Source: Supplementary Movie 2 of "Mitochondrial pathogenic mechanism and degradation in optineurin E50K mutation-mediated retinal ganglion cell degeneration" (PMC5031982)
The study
The authors ask how the glaucoma-associated E50K mutation in optineurin relates to mitochondria in retinal ganglion cells (RGCs), using aged transgenic mice and primary RGCs purified from postnatal day 3-5 Sprague-Dawley rats and transduced with AAV2 vectors.

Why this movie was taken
It is the control recording for the live imaging of mitochondria in RGC axons. The cell was transduced with AAV2-GFP (GFP alone, no added optineurin) and imaged after 2 days in culture; a companion movie shows a cell given AAV2-OPTN E50K-GFP. Single panel, shown in greyscale: the signal is MitoTracker Red CMXRos (12.5 nM), which labels mitochondria; GFP was used only to choose the cell. Confocal, 60x water-immersion objective, 37 °C, one image every 3 s for 3 min. The clock reads min:s. Labels mark rightward as anterograde (away from the cell body) and leftward as retrograde (towards it). Scale bar 20 µm.

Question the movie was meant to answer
How do mitochondria behave along the axon of a control RGC over 3 minutes: do they move, and if so which ones, in which direction and how fast?

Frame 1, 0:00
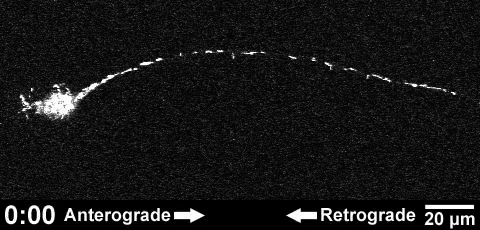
This cultured retinal ganglion cell has to supply a long, thin axon with mitochondria, which provide ATP and buffer calcium far from the cell body. MitoTracker Red CMXRos shows the mitochondria alone. Its uptake depends on membrane potential, so the labelled organelles were polarized when they took up the dye.

The soma is so packed with mitochondria that individual ones cannot be separated, and a few lie in short processes on the side opposite the axon, probably young dendrites. The proximal axon holds a nearly continuous file. Farther out, mitochondria become separate rods, mostly a few micrometres long, with empty stretches between them, over roughly 160 µm of visible axon. A few short spurs leave the main line, perhaps mitochondria entering small side branches.

In other neurons, axonal microtubules point plus-end outward, so kinesin-1, coupled through Miro and TRAK, carries mitochondria anterograde and dynein carries them retrograde, while anchors such as syntaphilin hold many in place. Movers typically travel at a few tenths of a micrometre to about 1 µm per second, so 3 s sampling should catch them.

The movie sets this transport baseline with GFP alone, for comparison with E50K. The frame shows a populated axon, with discrete mitochondria and gaps against which movement can be judged, but cannot yet say which are moving.

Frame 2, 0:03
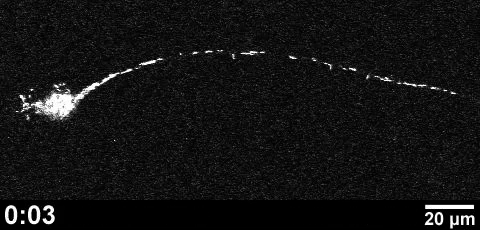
Most of this axon's mitochondria hold their position over the first 3 s, as expected if a large share are anchored or paused rather than engaged with active motors. The rods in the middle axon, the long gap beyond them and the small side spurs all keep their places, so the axon itself has not shifted and these can serve as landmarks. The spurs look like stable mitochondria, though whether they sit in side branches remains a guess.

The possible exception is in the distal axon, where signal now extends into a short gap just beyond the last spur. A small mitochondrion may have slid a few micrometres into it, or a neighbouring rod may have stretched or shifted towards the soma. One 3 s step cannot separate these from frame-to-frame variation in a thin, dim organelle, so direction and speed stay open. Crowding in the soma and proximal axon would hide any exchange there.

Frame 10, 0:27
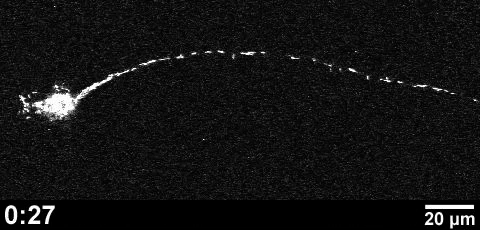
The axon's mitochondria now separate into a stationary majority and a few movers, with the clearest transport running anterograde. A small mitochondrion appears just ahead of the crowded proximal file at 0:09, is beside the lone mitochondrion ahead of it at 0:12, and has passed the innermost separate rod by 0:18. That is about 12 µm in 9 s, or 1.3 µm/s, a fast run of the kind kinesin drives on microtubules. Motors themselves are not seen. Behind it the front of the file advances more slowly. A longer rod breaks away at about 0:21 and is alongside the lone mitochondrion by 0:27, roughly 8 µm beyond where the file had ended. The lone mitochondrion stays put throughout, so movers and stationary mitochondria share the same narrow axon.

The small mitochondrion in the gap beyond the last spur joins its outer neighbours and then separates again, lying 3-4 µm nearer the soma by about 0:15. This is probably a short reversal, though overlap hides its path. Signal also appears several micrometres past the former last rod, from either an outgoing mitochondrion or one entering from beyond view.

The middle-axon rods and side spurs hold their places, so these are changes in mitochondrial position rather than axon drift.

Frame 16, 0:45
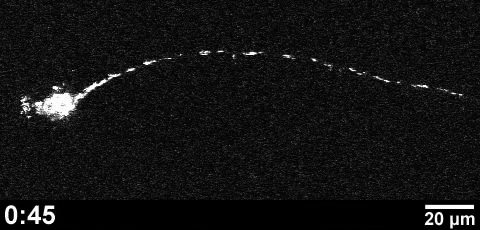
The axon keeps redistributing its mitochondria in short runs and pauses, now probably in both directions. The rod that broke from the proximal file passes the lone mitochondrion by 0:30 and reaches the innermost separate rod by 0:33, moving at about 1 µm/s. The merged signal then extends outward and meets the next rod by 0:36, where it stops and leaves a cleared stretch behind. At least one mitochondrion therefore ran, met others and docked; contact alone does not show fusion.

Just past the long gap, a rod shifts 2-3 µm towards the soma in the last few seconds. At the far end, the leading signal pulls back about 5 µm in 6 s, lies farther out again at 0:36, then returns by about 4 µm over the next 9 s. Both could be dynein-driven retrograde movement, although the far-end signals need not be one mitochondrion. A little nearer the soma, another mitochondrion probably advances about 5 µm by 0:42, so traffic there runs both ways.

The proximal file opens gaps, so its mitochondria are beginning to spread out, though crowding hides which ones moved. The most distal spur is gone by about 0:36, so my earlier description of all the spurs as stable was too broad. The rods just beyond the middle-axon spur remain stationary.

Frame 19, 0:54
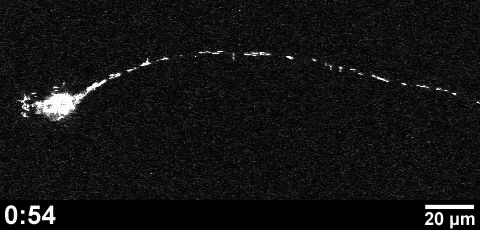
The axon now shows fast runs in opposite directions. The leading mitochondrion at the far end barely moves for 3 s, then reaches the limit of the visible axon by 0:54. It covers about 7 µm in 6 s, just over 1 µm/s, consistent with kinesin-driven transport. The earlier pullback there may have been one phase of a back-and-forth run.

A retrograde run probably begins just past the long gap. The rod that had stepped towards the soma parts: at 0:51 a separate mitochondrion lies inside the gap, about 5 µm nearer the soma, while the rest of the rod stays on the far side. By 0:54 signal joins the outer end of the group on the near side. That is roughly 1 µm/s, presumably by dynein. At 3 s sampling, an outward excursion from the near-side group is not excluded.

In the middle axon, one of the rods that met by 0:36 starts outward, extending 2-4 µm towards the next rod by 0:54. Contact there was therefore probably not lasting fusion.

The most distal spur stays absent. A new spur appears on the proximal axon, perhaps a mitochondrion turning into a side branch.

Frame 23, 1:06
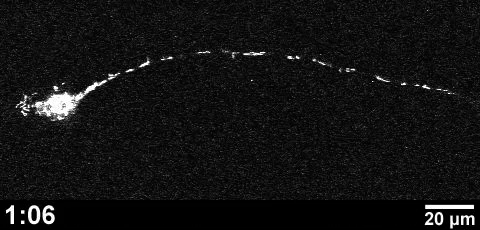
The axon now carries mitochondria both ways at once while most stay put. In the middle axon, the mitochondrion that began leaving the docked pair reaches the next rod by 1:00. By 1:03 it or that rod lies about 6 µm beyond the pair (roughly 0.5 µm/s), with a clear gap behind. This favours contact over lasting fusion. In the long gap, a mitochondrion visible at 0:57 has probably joined the rod on its far side by 1:00.

Farther out, two short mitochondria move towards the soma. One covers about 4 µm between 0:54 and 1:06, the other about 3.5 µm from 0:57, both near 0.4 µm/s and consistent with dynein-driven transport. Rods between and beside them hold, arguing against axon drift. The spur next to the inner one is lost by 1:00, so that spur probably belonged to a mitochondrion that moved or turned. At 1:06 another mitochondrion emerges on the outer side of the rod past the long gap.

The mitochondrion that led the far end is no longer seen after 0:54 and has probably left the visible axon. Behind it, the leading signal advances and then falls back by 1:06, although its identity is uncertain.

Mitochondria in the short process opposite the axon bend and rearrange locally.

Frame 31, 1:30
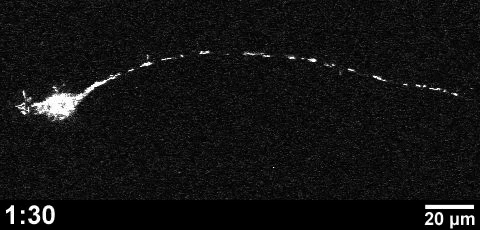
The axon keeps shuttling mitochondria in both directions, and several runs are now sustained. In the middle axon, the outward-moving mitochondrion passes the spur's position and joins the group beyond it by about 1:27. It has covered about 12 µm since leaving the docked pair, near 0.35 µm/s. The spur itself is no longer seen after 1:06, just as the traveller arrives, so it was not the stable landmark I took it for.

Past the long gap, mitochondria approach and pass one another. One leaves the rod at the gap and moves outward about 4-5 µm by 1:15, at 0.5 µm/s. Another moves towards the soma from 1:24 at about 1 µm/s, so that by 1:30 bright signal lies over the next rod with a gap behind it. The outer of the two earlier retrograde movers continues to about 10 µm in total by 1:27, a real retrograde run. Still farther out, a mitochondrion crosses about 6 µm outward between 1:12 and 1:30.

At the far end, the leading signal runs about 5 µm outward by 1:21, then returns most of that distance by 1:27, as expected when kinesin and dynein act alternately on one cargo, if it is one mitochondrion.

Opposite the axon, a mitochondrion straightens to about 5 µm by 1:15 and stays extended, while a second extension is gone within 3 s.

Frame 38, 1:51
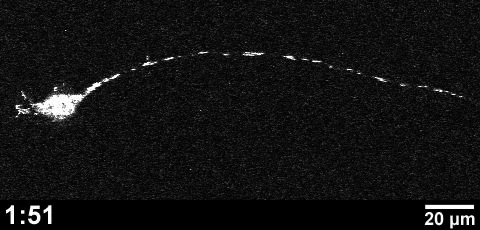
A mitochondrion now crosses the long gap outward, refuelling a stretch that had been empty. It emerges from the group on the near side at 1:30, moves about 6 µm at roughly 0.35 µm/s, and meets the rod on the far side by 1:51, consistent with kinesin-driven transport. Closer to the soma, a small mitochondrion parts from the lone one ahead of the proximal file and creeps about 4 µm outward. The other inner rods and the proximal spur largely hold position, probably anchored or paused.

Past the long gap, the retrograde arrival seen at 1:30 did not stop. At 1:33 signal lies about 5 µm nearer the soma, joined to the rod at the gap, which fits a run of about 11 µm in 9 s. Dynein-driven transport would explain this, although overlap with other movers leaves identity uncertain.

The far end moves only in short steps. Its leading signal holds until about 1:42, then advances about 2 µm and has not fallen back by 1:51. The next group inward also ends 2-3 µm farther out.

In the short process opposite the axon, the extended mitochondrion tilts while those beside it rearrange from a compact tangle into separate strands. This suggests local movement or bending of the unlabelled process, rather than long-range transport.

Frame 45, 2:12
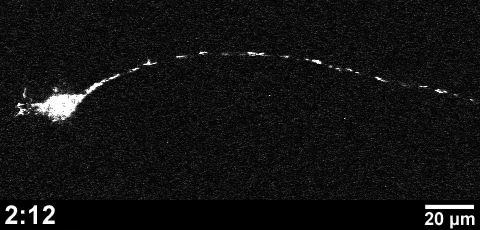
The axon now clears one of its quieter stretches by outward transport while a mitochondrion crosses the long gap the other way. Just beyond the persistent proximal spur, a rod moves outward without a clear reversal from 1:51 to about 2:06, covering roughly 6 µm at about 0.4 µm/s, then largely stops. It leaves a cleared gap of about 8 µm behind it while the spur and the next rod outward hold position, so this is transport, probably kinesin-driven, rather than axon drift. The rod had been paused, not anchored.

Past the long gap, neighbouring mitochondria part in opposite directions. One moves outward and joins the next rod by about 2:03. The other heads towards the soma: it is inside the gap by 2:06, about halfway across at 2:09, and has reached or nearly reached the near-side group by 2:12. That is a retrograde run of about 8 µm at 0.6-0.8 µm/s, consistent with dynein, and the rod left on the far side does not follow.

At the far end, a mitochondrion moves outward and sits at the limit of the visible axon from 2:06, with sparser signal behind it, consistent with continued outward passage. Mitochondria opposite the axon only rearrange locally.

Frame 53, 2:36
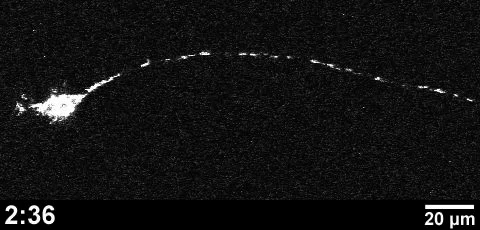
The proximal axon now exports mitochondria past the persistent spur, refilling the stretch cleared in the previous interval. A rod lying at the spur until 2:15 appears about 5 µm farther out by 2:21, close to 0.9 µm/s, then slows to roughly half that speed as it approaches the rods ahead by 2:27. Over the same period the short pieces between the crowded file and the spur move up to it. A fainter mitochondrion seems to follow, about 4 µm farther out at 2:36 than at 2:33. Both fit kinesin-driven transport. The spur hardly shifts, so moving mitochondria can probably pass a stationary one.

Retrograde traffic continues in the middle axon. The group on the near side of the long gap extends about 5 µm towards the soma between 2:15 and 2:24, and a separate mitochondrion then crosses the empty stretch to the rods nearer the soma by 2:36, at up to about 1 µm/s. If this is the mitochondrion that crossed the long gap, it has run about 30 µm back in about 36 s.

In the distal axon, two mitochondria move outward by 8-10 µm each, at 0.35-0.6 µm/s. At the visible end, signal shifts about 3 µm inward from 2:30 to 2:36.

Opposite the axon, the extended mitochondrion stays straight until 2:21, then shortens and curls by 2:36.

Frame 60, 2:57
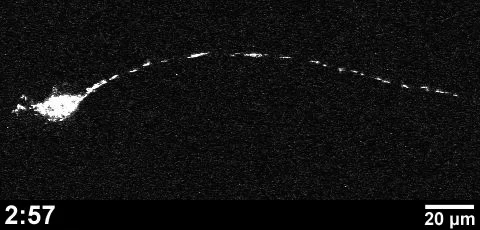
The proximal axon keeps feeding mitochondria outward from its crowded file. The file's leading end advances slowly from about 2:39, then breaks into separate rods, and by 2:57 one has closed most of the gap to the persistent spur. The front gains about 7 µm in 21 s (roughly 0.3 µm/s), again consistent with kinesin-driven export. A smaller mitochondrion leaves the spur outward at a similar speed, about 6 µm by 2:57. Just past the spur, the rods exported earlier gather into one group about 8 µm long with two overlapping strands at 2:48, so they probably lie side by side rather than fused.

At the far end, the outermost mitochondrion comes back. Having begun to shift inward, it is next to the mitochondrion behind it at 2:39, with nothing left at the limit, and by 2:45 the two signals overlap. That is roughly 7 µm in 9 s, probably a dynein-driven retrograde run.

Elsewhere the movement is outward. A mitochondrion in the long gap advances about 5 µm towards its far side, and in the distal axon another covers about 4 µm by 2:48.

Opposite the axon, a mitochondrion extends about 2.5 µm away from the soma by 2:48, then partly draws back.

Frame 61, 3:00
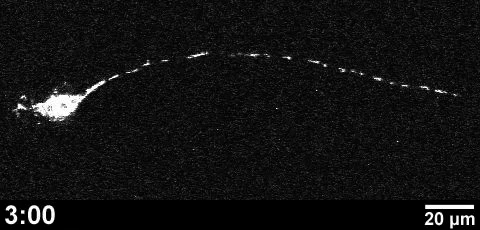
The axon mostly pauses over this last 3 s. The mitochondrion nearing the persistent spur does not advance its front noticeably, and the exported group beyond the spur holds too, so the latest outward run has probably paused. The mitochondrion in the long gap is about 1 µm farther out and close to the rod on its far side. In the distal axon, one elongated signal resolves into a rod and a small piece about 2 µm farther out. Two overlapping mitochondria may have parted; one step cannot establish fission. The far end holds, and mitochondria opposite the axon only rearrange locally.

Over 3 min, this control axon kept most mitochondria stationary at any moment while a minority moved in bouts. Anterograde runs went at roughly 0.3-1.3 µm/s, probably kinesin-driven, and included export from the proximal file. Retrograde runs were also real, about 8-12 µm long at roughly 0.3-1.1 µm/s, probably dynein-driven, although crowding often left identities uncertain. Paused mitochondria could resume moving, so stationary did not always mean anchored. One cell gives a baseline for E50K, not a comparison.

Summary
This control retinal ganglion cell supplies its axon from a soma packed with mitochondria, through a nearly continuous proximal file that gives way to separate rods and gaps. At any moment most axonal mitochondria were stationary, while a minority ran in both directions, sometimes passing one another. A small mitochondrion shot out from the front of the file at about 1.3 µm/s (0:09-0:18), and a longer rod followed it, docking with the rods ahead by 0:36. From 0:51 a mitochondrion left that docked site and moved about 12 µm outward by 1:24. The long gap was crossed both ways: outward from 1:30 to 1:51, inward from 2:00 to 2:12 and probably inward around 0:51. Export past the proximal spur ran from 1:51 to 2:06 and again after 2:15, and the file advanced until 2:57. At the far end, one leader probably left view at 0:54, while another returned inward from about 2:33 to 2:45. Kinesin and dynein are inferred; neither is visible. In cultured rat RGCs, knocking down Kif5a reduced anterograde mitochondrial transport (PMC9983700).

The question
Mostly answered for this cell. Mitochondria move both ways. The clearest anterograde runs are those leaving the proximal file (0:09-0:36, 2:39-2:57), passing the proximal spur (1:51-2:27), crossing the middle axon (0:51-1:24) and crossing the long gap (1:30-1:51), at roughly 0.3-1.3 µm/s. Retrograde runs include about 10 µm in the distal axon (0:57-1:27, 0.3-0.4 µm/s), about 11 µm past the long gap (1:24-1:33, about 1 µm/s), about 8 µm across the gap (2:00-2:12) and the return at the far end. Anterograde runs look more frequent. Most other mitochondria pause or stay put. Crowding, overlap and 3 s sampling prevent following every organelle, so the movie gives no reliable moving fraction or directional ratio. One cell cannot show an effect of E50K.

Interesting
First, the proximal file may act as a reservoir that releases mitochondria in bouts. Its front advances, breaks into rods and is followed by export past the spur. I am fairly sure of the export, less of a reservoir. Photoactivating mitochondria in the soma or file and tracking them outward would test it.

Second, moving mitochondria pass stationary and oncoming ones and lie alongside neighbours without evident lasting fusion, as when one left the docked pair after 0:51. This could mean separate microtubule tracks or brief docking. Confidence is good for passing and low for absence of fusion; matrix photoactivation with super-resolution imaging would test content exchange.

Third, small spurs appear, vanish or persist. The most distal is lost by 0:36, another as its mitochondrion moves off by 1:00, the middle one as a traveller arrives just after 1:06, and the proximal one arises by 0:54. They may mark mitochondria entering nascent branches, or turning within the axon. Confidence is low. Imaging a membrane or actin marker alongside MitoTracker in z-stacks would distinguish these from focus changes.

